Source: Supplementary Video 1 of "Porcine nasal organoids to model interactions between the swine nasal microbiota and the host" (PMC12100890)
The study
The authors grow organoids from the nasal lining of 4-week-old piglets (turbinate tissue, or cells collected with cytology brushes), characterise their structure and cell types, and use them to study nasal bacteria and the host response.

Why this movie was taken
It is part of the basic description of the organoids, before any bacteria experiments. Living 3D porcine nasal organoids (PNOs), grown in Matrigel, were viewed by ordinary light microscopy to check for cilia movement. There is no stain or fluorescent marker; contrast comes only from transmitted light. The layout is a slide with a printed heading above one square movie panel. The methods give ×20 and ×40 for these observations, but not which was used here. Culture age, growth or differentiation medium, tissue or brush origin, frame interval and playback speed are not stated for this clip, and there is no scale bar or clock.

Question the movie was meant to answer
Is there any movement in or around a living 3D nasal organoid, and if so, where and of what kind?

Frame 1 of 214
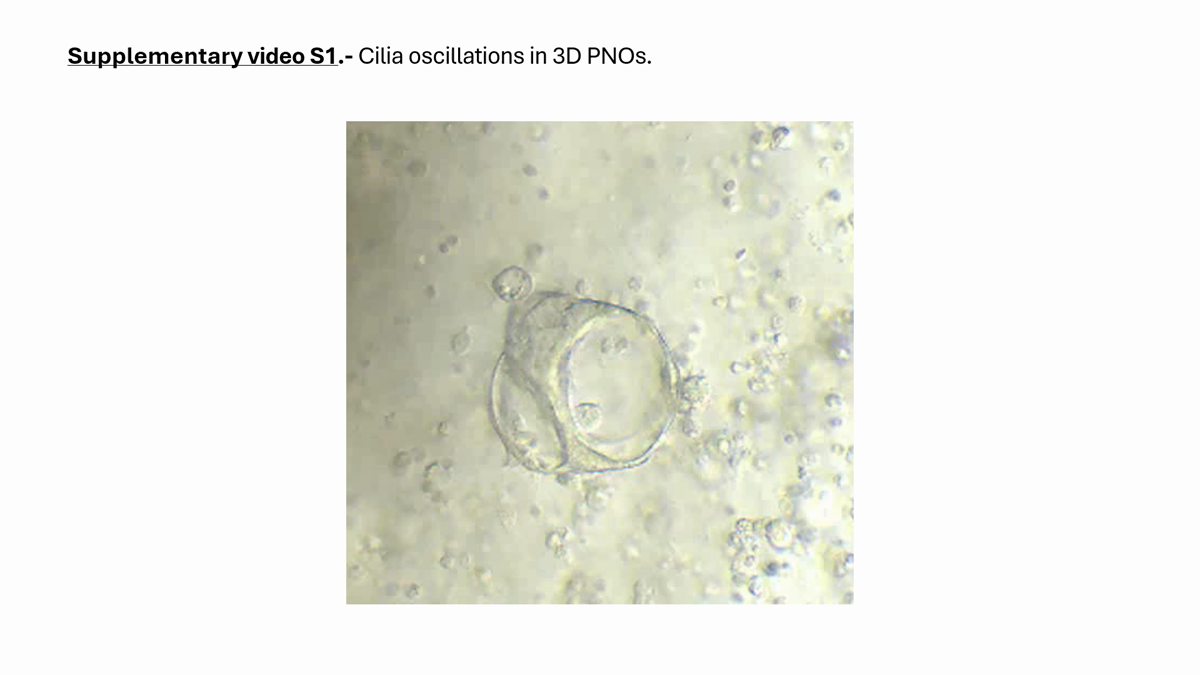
This porcine nasal organoid is a hollow epithelial cyst, grown from the stem-like basal cells of a piglet's nasal lining. In airway organoids embedded in Matrigel, cells usually anchor their basal side to the gel and turn their apical side inward, so cilia and secreted mucus face a closed lumen. In the nose, multiciliated cells beat many times per second, driven by dynein motors sliding axonemal microtubules, and sweep mucus and trapped microbes away. Inside a sealed cyst the same beating can only stir the fluid, so loose lumen contents become natural flow tracers.

Here the epithelium has already formed fluid-filled spaces: a large, clear, rounded lumen and a narrower compartment beside it, divided by a septum, perhaps because cysts fused or the wall folded. The wall is thin over much of its circumference, which suggests cells flattened by lumen swelling. A rounded body, probably a shed cell, lies near the septal side of the large lumen, with two smaller bodies nearer its far wall; the narrow compartment also holds material. A small cyst adjoins the organoid, and single cells or debris sit in the surrounding gel.

Individual cilia are not resolved, and one frame cannot show beating. The test is whether the lumen contents or the apical surface move while the bodies in the gel stay still.

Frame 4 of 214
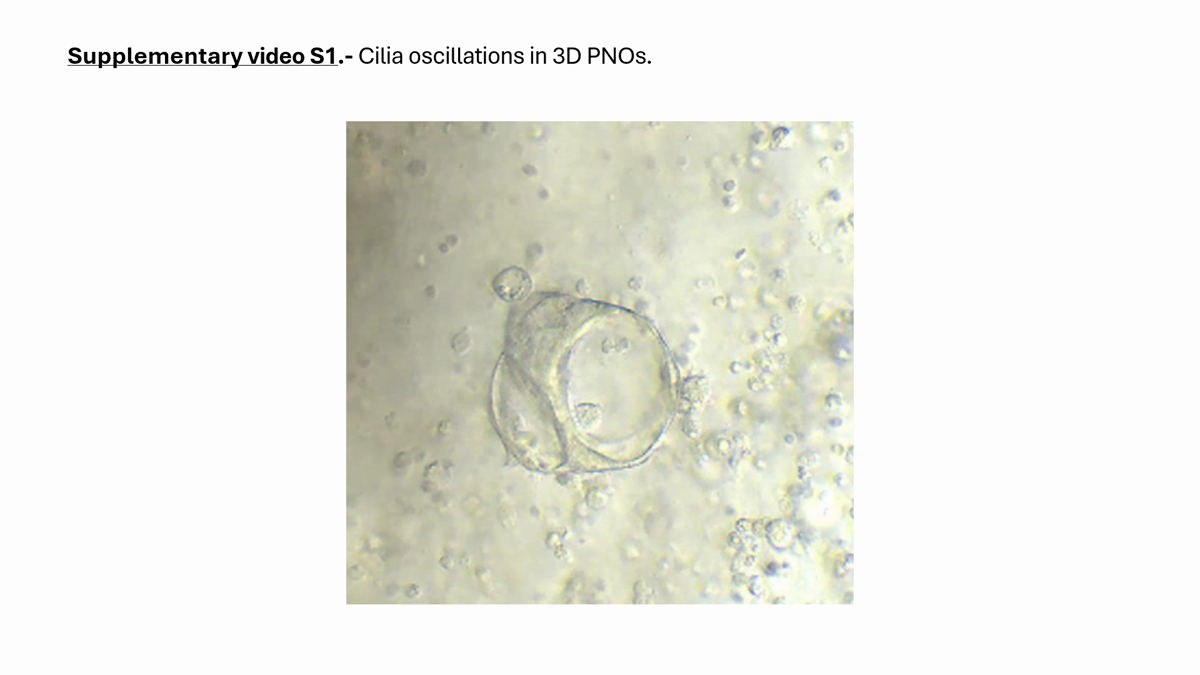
The epithelium along the septum already shimmers, while the organoid as a whole holds still. Between the two sharpest of these frames, the lining on both septal faces, toward the large lumen and toward the narrow compartment, changes about twice as much as the outer wall, the roof tissue or the neighbouring cyst. Beating cilia on the apical surface would do this: each frame catches the fringe at a different point in its stroke, so its texture is reshuffled while the cells beneath stay put. Single cilia are not resolved, and the picture also sharpens after the first frame, so three frames alone make this a suspicion.

The contents of the large lumen do not yet travel. The rounded, probably shed cell stays beside the septum, the two smaller bodies keep their places, and a very faint third body lies on their septal side.

That contrast is expected. In children's nasal epithelium cilia beat about ten times per second (PMC7545929), whereas the slow net flow they produce needs many strokes to carry a cell-sized body a visible distance.

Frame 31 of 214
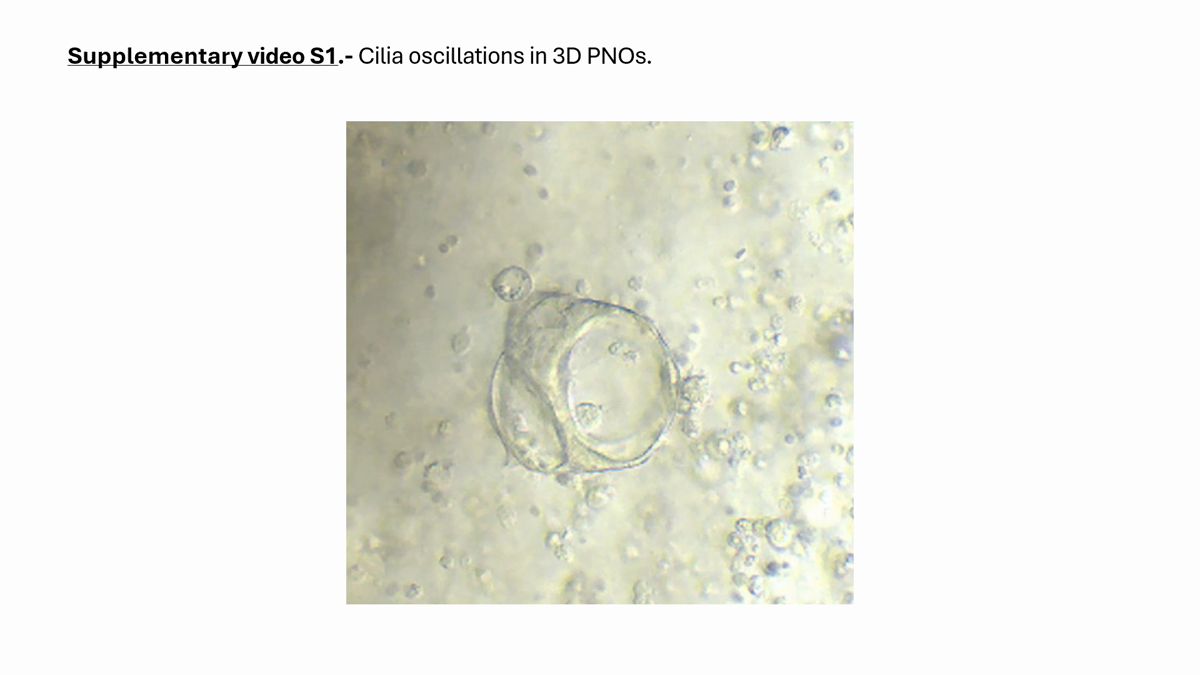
The fluid in the large lumen is now moving, carrying the pair of small bodies with it, while the septal lining keeps flickering. The pair drifts toward the outer wall and the line joining its members tilts by roughly a quarter of a right angle or a little more, so it turns as well as travels. On its septal side, the fainter third body goes the other way, toward the septum, slowly at first and then faster. The walls, the neighbouring cyst and the bodies in the gel stay put, which rules out stage drift.

Opposite travel on the two sides is what a curved flow would produce. The flicker stays confined to the septal faces of both compartments, where it is more than twice as strong as in the outer wall or gel, and is reshuffled from one new frame to the next. That is how beating cilia look when sampled too slowly, so cilia on the septum are the likely driver; individual cilia are not resolved.

The larger, probably shed cell does not move, so it may be attached or sitting in slow fluid. A small speck is now clear beside it.

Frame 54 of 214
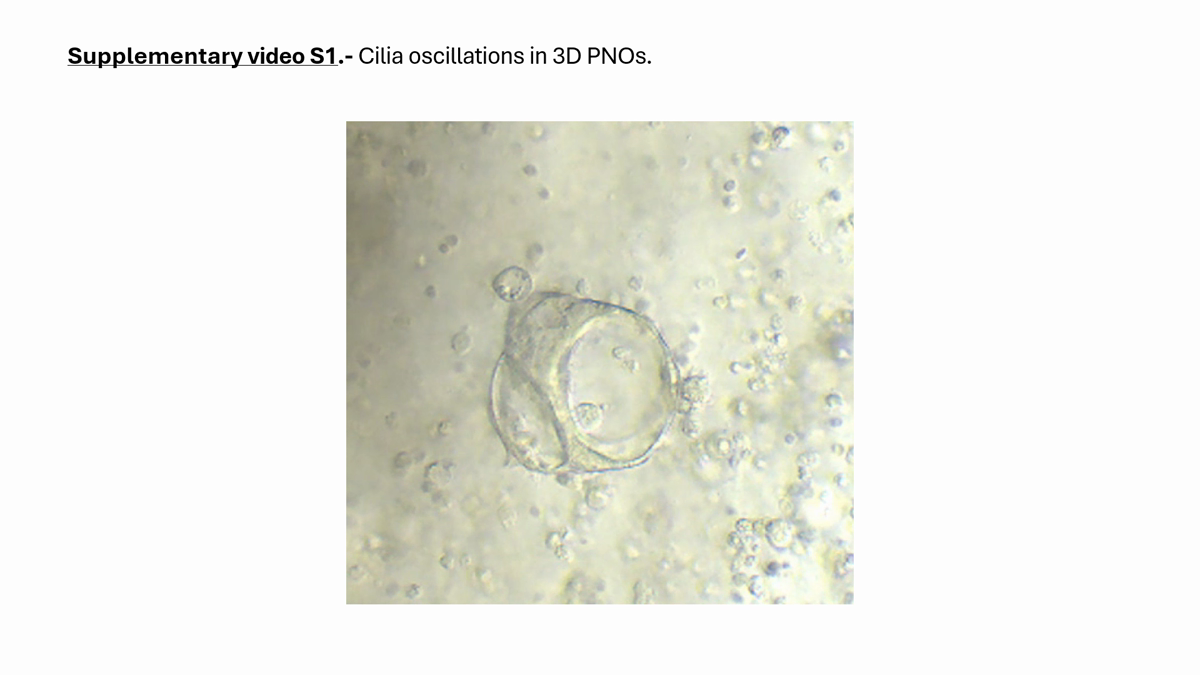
The fluid in the large lumen is circulating, and the third body shows the path. It has come up along the flickering septal lining, away from the large, probably shed cell, and now crosses the far end of the lumen toward the outer wall, darker and easier to see. It is faint while beside the septum, so its identity there is probable rather than certain. The paired bodies, lying nearer the outer wall, move the other way, toward the large cell's end, and the line between them turns the same way as before by roughly another 15 to 20 degrees.

Up along the septum, over the far end and down the outer side is one loop. Cilia on the septal lining pushing fluid away from the large cell would drive it, with the return flow along the outer side because the cyst is closed. Settling would carry everything one way, and random thermal motion would not give such steady, matching travel; convection is less easily excluded.

The pair stays close, perhaps linked by mucus. The large cell does not move or turn and its speck stays with it.

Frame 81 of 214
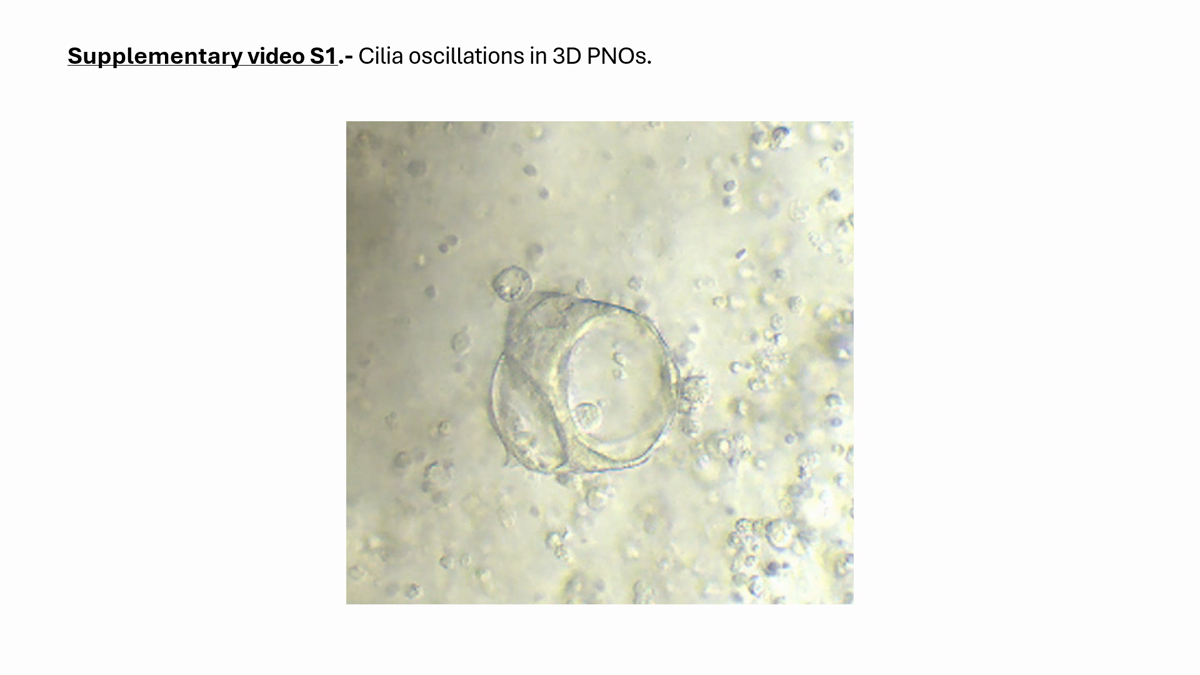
The circulating luminal fluid now turns the paired bodies faster, by roughly another 45 to 55 degrees, more than twice the turn of the previous, slightly shorter interval. The partner nearer the outer wall does most of the travelling, swinging round on the large cell's side of the lumen and back toward the septum, while the other stays closer to its place. The gap between them shrinks by about a quarter, so they may be tilting in depth or joined only loosely.

The third body travels along the far end of the lumen from the septal side until it lies beyond the pair, almost in line with it. It is therefore a separate particle, heading toward the outer wall while the swinging partner heads back toward the septum. Opposite directions on opposite sides of one centre are what a single eddy gives.

The septal linings of both compartments keep flickering from frame to frame, the outer wall does not, and the large, probably shed cell stays beside the septum. This patchy ciliary activity on one side of the lumen is the likely engine of the eddy, though single cilia are not resolved.

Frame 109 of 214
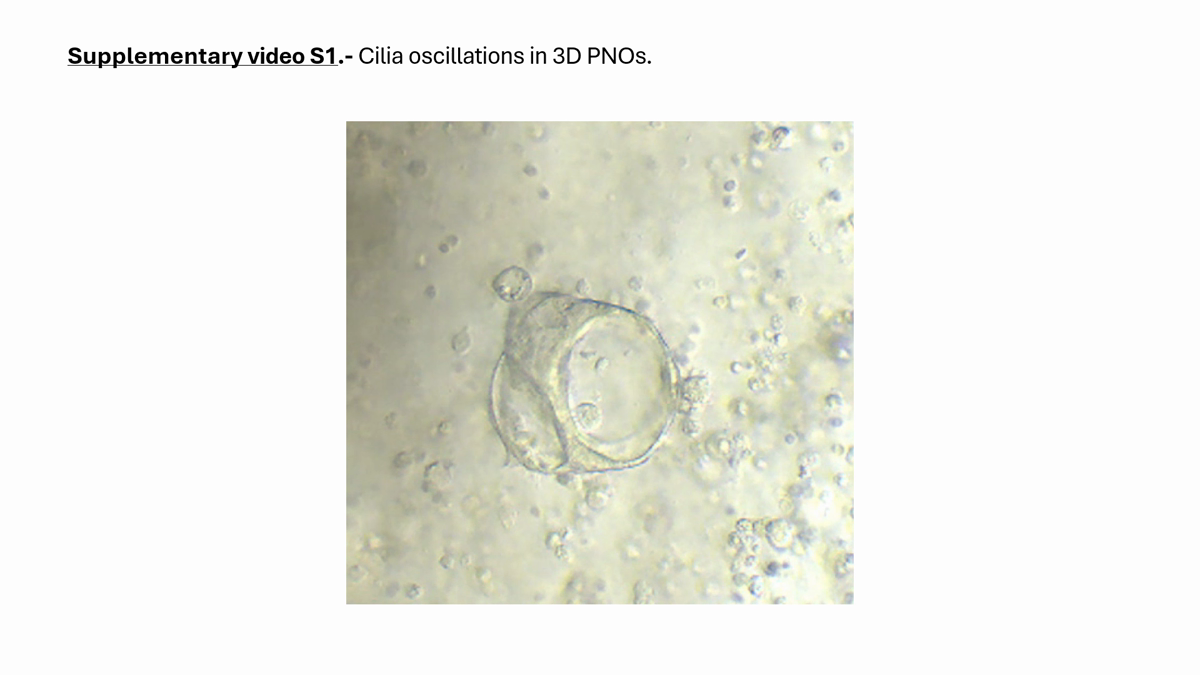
The circulation sweeps the pair across to the septum, where one partner speeds up sharply beside the flickering lining. The pair barely moves at first. Then the dimmer partner passes from the large cell's side of the brighter one to its septal side and is swept along the septum toward the far end, the brighter one following. The line between them turns by about 120 degrees. Their gap first widens by about half and then narrows again, so they are not rigidly joined; fluid moving faster near the septum would pull the leading partner ahead.

Meanwhile the third body moves on toward the outer wall, opposite to the pair, as a common eddy requires. Fast travel beside the septum and slow travel on the outer side place the drive at the septal lining, where cilia appear to beat, and fit convection or settling poorly.

The speck beside the large, probably shed cell lifts away from it and fades to a pale spot, so it is loose or on a slack tether. The large cell itself and the epithelial walls stay put.

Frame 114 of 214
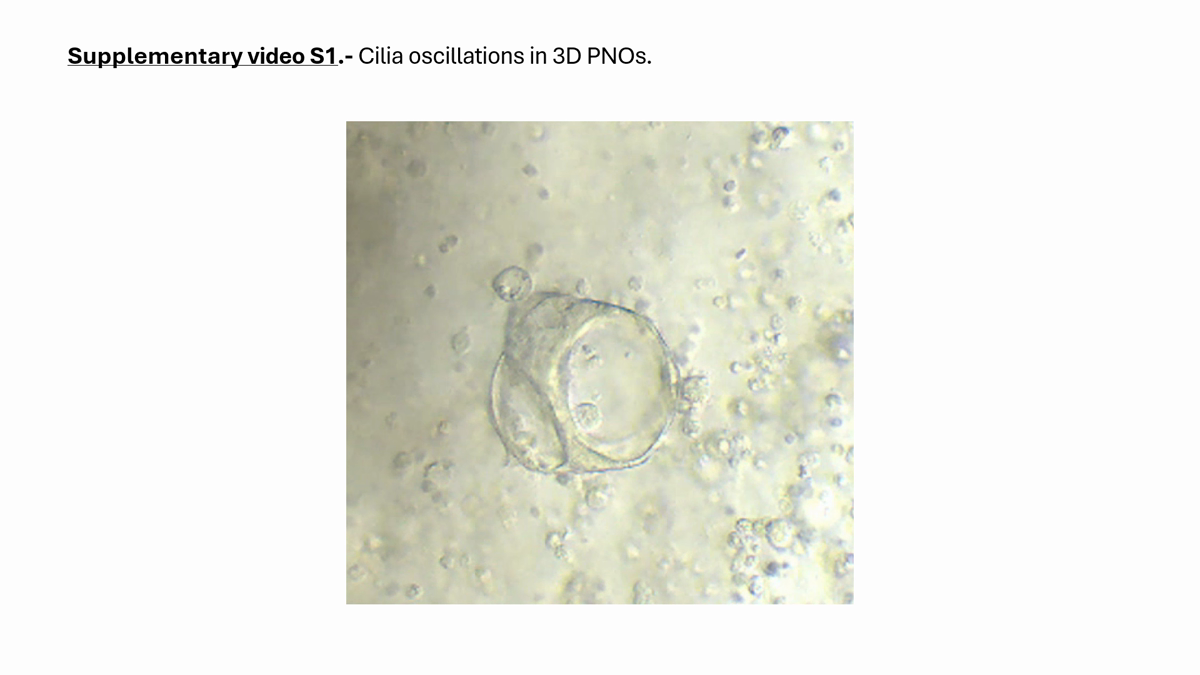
The flow along the septal lining carries both partners of the clump toward the far end of the lumen and turns them by about another 25 degrees in only five frames. The brighter partner travels somewhat farther, swinging toward the septum behind the dimmer one, which also moves ahead. The gap between them shrinks by roughly a third, so the clump is tilting in depth or its members are closing up as the rear one enters the fast fluid. The brighter partner loses its pale centre, which fits tumbling.

The third body, far from the septum, darkens but barely travels. Fast movement beside the flickering septal lining and slow movement near the outer wall continue the pattern expected if cilia on the septum drive the circulation. The flicker itself is unchanged in strength, so the quick swing need not mean that the cilia beat harder; the clump has simply reached the fastest part of its path.

The pale speck stays a little off the large, probably shed cell. That cell, the epithelial walls and outside bodies stay still.

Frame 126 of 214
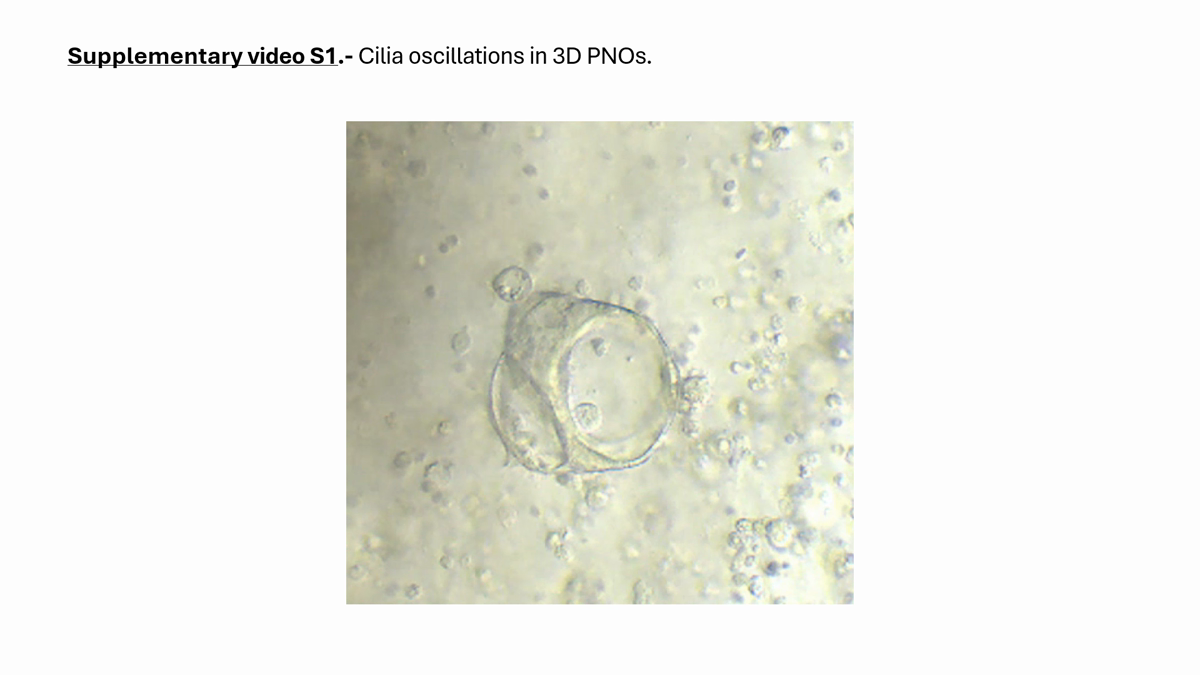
The circulating fluid folds or tips the clump into a compact body and carries it over the far end of the lumen, away from the septum. The gap between the partners closes within about the first six frames, leaving one wedge-shaped outline with a dark end. The clump has probably turned nearly end-on, so one partner overlaps the other, although a flexible mucus link could also have let them come together. Leaving the septum here is the next stage of the same loop, not a reversal of the flow.

The third body, on the outer side, shifts slightly toward the outer wall and the large cell's end, and becomes smaller and crisper, probably from a change in depth. Movement away from the large cell on the septal side and toward it on the outer side again fits one eddy.

The speck moves farther from the large, probably shed cell and shrinks to a small mark, so it is loose or on a slack tether. The septal linings of both compartments still flicker, as beating cilia would, while the large cell and the rest of the wall stay still.

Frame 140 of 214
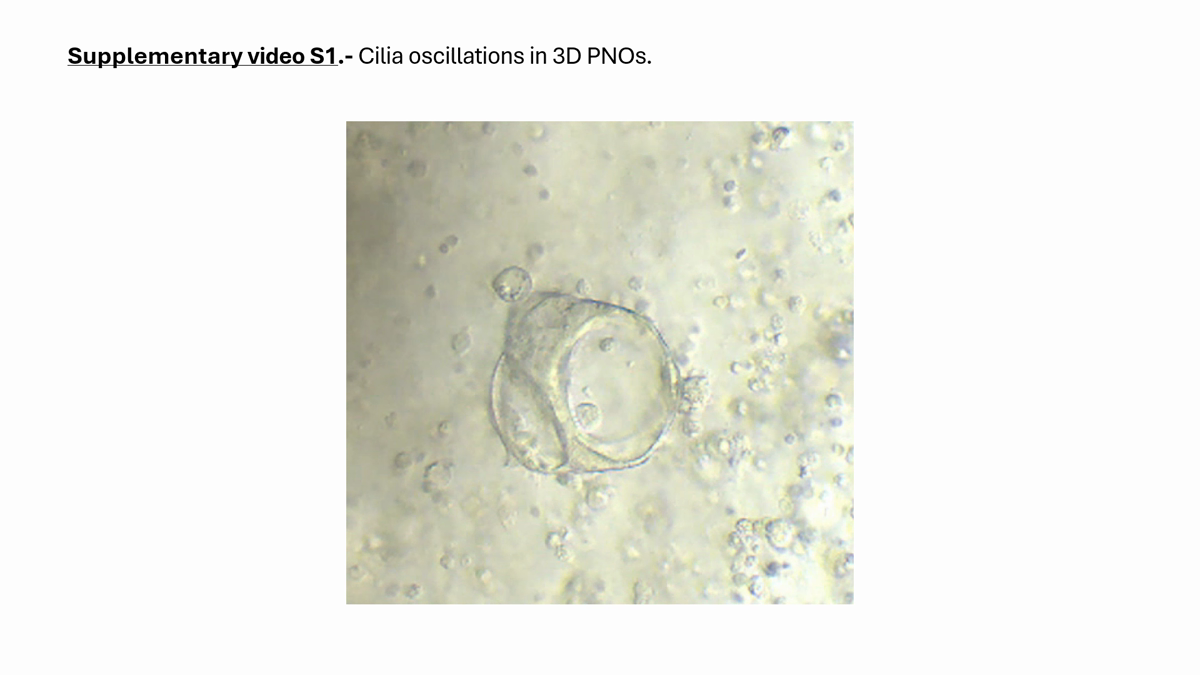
The luminal fluid keeps carrying the clump across the far end of the lumen, away from the septum, with little obvious tumbling. Its wedge outline rounds into a single compact body with one darker side. An end-on clump would look like this, and so would partners drawn together by mucus.

The third body creeps down the outer side toward the large cell's end. The two bodies diverge because they sit at different points of one loop, the clump on the far-end stretch and the third body on the outer stretch. The third body is now at its slowest, about a quarter of its speed beside the septum, as expected far from a septal drive.

The third body turns from dark to pale while the epithelial walls stay equally sharp, so it has probably changed depth. The speck near the large, probably shed cell becomes distinct and shifts toward the septum, so the fluid there is moving too. The septal linings continue to flicker and the large cell and outer wall do not move; cilia on the septum remain the likely driver, though single cilia are not resolved.

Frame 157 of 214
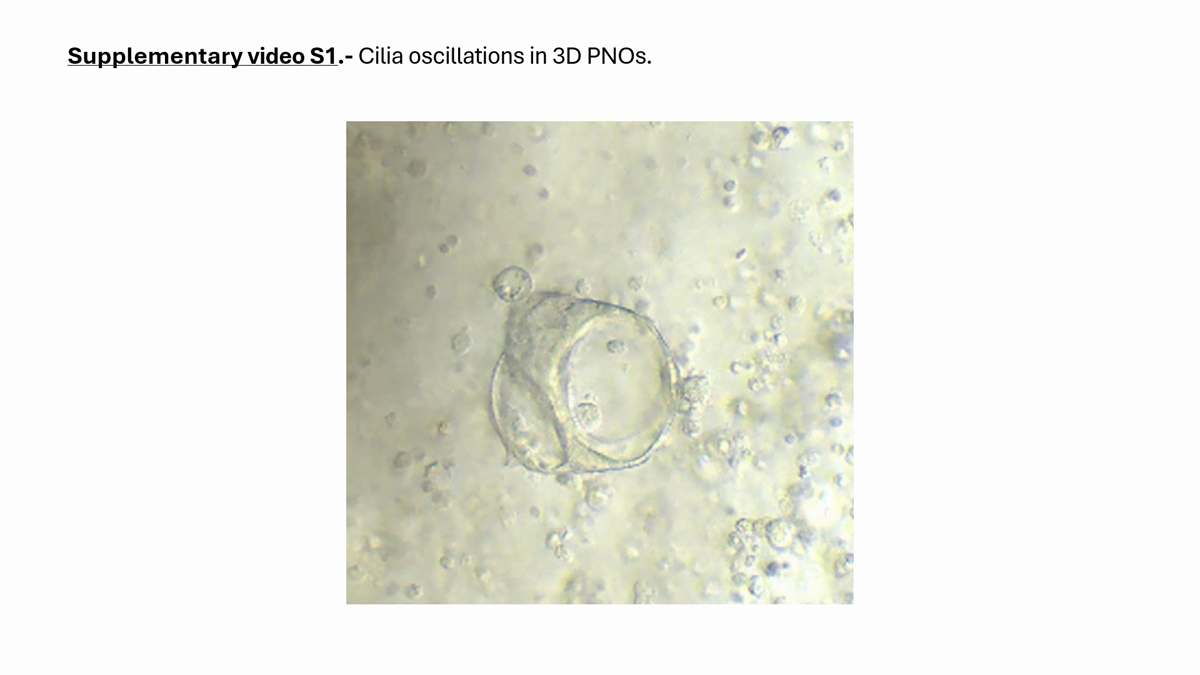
The circulation keeps carrying the clump toward the outer side while gradually tipping it back side-on. Its compact, rounded outline lengthens into an oval lying roughly across the lumen, from septum to outer wall. This supports my view that it had been nearly end-on, and makes permanent merging by mucus less likely, though a flexible link could also let it open out again.

The third body rounds the outer end of its path and starts back toward the septum, on the large cell's side of the clump, fading as it probably leaves the focal plane. The clump goes outward on the far-end stretch while the third body returns inward on the opposite stretch, so the neighbours pass in opposite directions within one eddy. The third body has now gone most of the way round the loop without reversing its sense of travel.

The speck draws closer to the large, probably shed cell, consistent with a slack tether or a small local swirl. The lining on both septal faces still flickers, as beating cilia would, while that cell and the outer wall stay still.

